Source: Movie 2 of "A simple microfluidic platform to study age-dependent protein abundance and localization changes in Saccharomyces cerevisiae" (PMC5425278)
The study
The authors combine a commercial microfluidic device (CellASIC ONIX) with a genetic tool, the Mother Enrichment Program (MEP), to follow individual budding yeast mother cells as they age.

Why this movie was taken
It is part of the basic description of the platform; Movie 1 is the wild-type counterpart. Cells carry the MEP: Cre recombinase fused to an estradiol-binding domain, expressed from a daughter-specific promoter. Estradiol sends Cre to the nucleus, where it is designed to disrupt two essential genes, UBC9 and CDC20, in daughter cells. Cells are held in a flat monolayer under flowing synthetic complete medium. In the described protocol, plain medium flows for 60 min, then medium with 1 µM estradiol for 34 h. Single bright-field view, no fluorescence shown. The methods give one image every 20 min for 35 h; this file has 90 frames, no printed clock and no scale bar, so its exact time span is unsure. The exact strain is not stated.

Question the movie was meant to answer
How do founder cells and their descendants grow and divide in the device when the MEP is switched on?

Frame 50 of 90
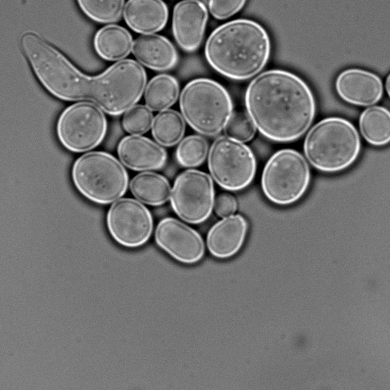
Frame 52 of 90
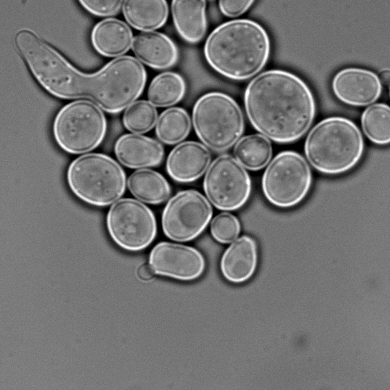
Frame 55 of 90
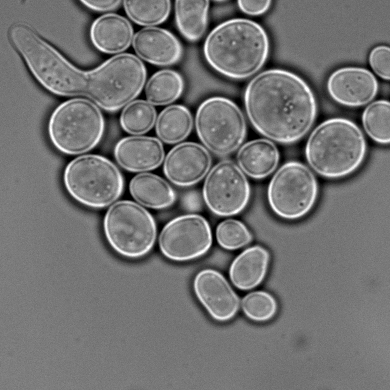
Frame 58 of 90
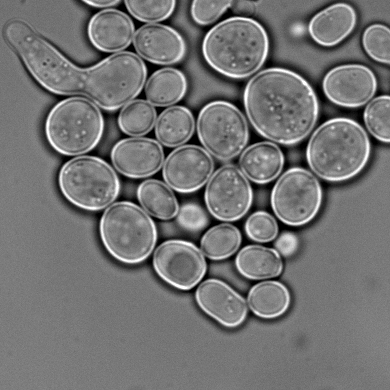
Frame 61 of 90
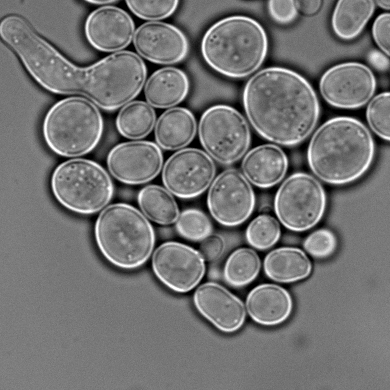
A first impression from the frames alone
Twin buds start together on both sides of an old junction after a long pause, forming a four-cell rosette. Seen: after about 28 frames without visible budding, a small body appears on each side of the junction of this pair at nearly the same frame. Both grow, and for many frames all four cells converge on one point. Known: axial budding uses the old neck, and Cdk1 inactivation in metaphase-arrested yeast can trigger rebudding without cytokinesis. Inference: two compartments sharing one cytoplasm may have re-entered a budding state together, by slippage or a very late mitotic exit. Such synchrony would be less likely from two independent cells after so long a wait. It may be a rare escape route from MEP arrest.

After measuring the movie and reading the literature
Stalled yeast pair buds again on both sides
In one of four clear long-stalled mother-and-bud pairs, two new buds appeared at nearly the same moment beside the old junction after about four and a half hours without budding; a very late ordinary division is the likeliest cause, but the movie cannot show whether the two cells had already divided.

The test that would settle the cause cannot be run: there is no nuclear or septum marker, so the date of cytokinesis is unknown. What follows is one pair, 1 of 4 clear stalled pairs in the movie.

The event itself is real. The central first daughter (C) made a bud at frame 11 and another, E, at frame 20. C and E then went 27-28 frames without a visible bud while both grew large. The founder buds every 7 frames and the paper gives it 69 min per cycle, so the pause is about 4.5 h. At frame 48 two bodies appear, one each side of the C-E junction, within a frame of each other, and grow into full cells. The four cells meet at one point to about frame 67.

The other clear stalled pairs differ. L with L2 and P with P2 show no twin buds; N with Q gives a one-sided long projection. So this is not a general behaviour of stalled pairs.

Between frames 81 and 82 the C-E gap jumps from 9.5 to 26.1 px and both cells remain intact. They were separate by then, which does not tell us about frame 48. The position of the left body against C and a notch on E's rim suggest that each partner made one bud.

I favour a very late division followed by ordinary axial budding, at about 60%. The buds are beside the old neck, and E was 82% of C's area, so no long small-daughter delay is expected; equal-sized wild-type daughters lag by 8 min in glucose (PMC2756959). Rebudding cells that have not divided place buds nearly always distal to the old site (PMC10120774).

Several measurements go the other way. Two of two wild-type pairs in the same device lagged by 7 and 9 frames, although their daughters were small. C and E stayed attached for over 30 frames after budding. They stopped enlarging around frames 42-44, before buds are visible. Slippage without Cdc20 is also documented, in a checkpoint mutant (PMC3305350). Slippage therefore keeps about 27%.

The source paper describes daughters as arrested and follows only the founder in Figure 1; Figures 2 and 3 show protein localization and no such event. Rebudding from mitotic arrest is known, so what remains new is a single example under this program. C had already budded twice after birth, so a slow third cycle before full arrest is a sufficient account, as inference. A nuclear and a septum marker in pairs stalled for hours would decide.

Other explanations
1. Slippage: both compartments rebud while sharing one cytoplasm and separate later (about 27%). For: synchrony within a frame, against 7-9 frames in wild type; junction closed to frame 81; slippage with rebudding can occur without Cdc20 in nocodazole-treated bub2 mutants (PMC3305350). Against: that is a checkpoint mutant; rebudding undivided cells place buds nearly always distal to the old site (PMC10120774), and these are proximal. The later separation does not exclude it.
2. Early cytokinesis, then two unbudded cells entering Start together by chance or a shared cue (about 8%). Synchrony after 27 frames is less expected; not excluded.
3. One or both bodies belong to neighbours (about 5%). M was making its own left bud at frames 46-48. R as a bud of B is not excluded; the notch on E's rim argues against it.
4. Focus or display artefact: rejected, since both bodies become full cells lasting to frame 90.

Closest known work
- PMC10120774 (opened, passages), nearest: Cdk1 inhibition in metaphase-arrested yeast triggers rebudding without cytokinesis. Same: new buds from a mitotically arrested mother-bud body. Differs: drug-induced; buds nearly always distal.
- PMC3305350 (opened, passages): nocodazole-treated bub2 mutants slip and rebud through Cdh1 without Cdc20. Differs: checkpoint mutant.
- PMC2756959 (opened, passages): cdc20 block-release cells rebud after division; equal-sized daughters lag by 8 min in glucose. Differs: Cdc20 is restored deliberately.
- PMC9340479 (abstract only): Cdc20-depleted fission yeast uncouple mitosis and cytokinesis. Differs: species.
- PMC5425278 (source, passages): same movie, event not described.
What is left as new: one time-lapse example of near-simultaneous proximal budding by a stalled pair under the Mother Enrichment Program. The original program paper (Lindstrom and Gottschling 2009), which I recall as describing residual daughter divisions, was not found in the searches and not opened.

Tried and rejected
- E as a bud of the founder or of L: unlikely, both were budding elsewhere.
- W as the founder's bud: rejected, its own bud is visible at frame 48.
- Shared cytoplasm from the grey junction at frames 51-67: bright-field cannot separate an open neck from touching walls.
- A bright spot at the old hub from frame 82: not growing through frame 90, so not counted as a bud.
- Repeat in other stalled pairs: looked for, not found in L-L2, P-P2 or N-Q.
- Wild-type synchrony as support for ordinary budding: came out against (lags of 7 and 9 frames).
- Numbers in Figure 1b as hours: dropped, they may be division counts.

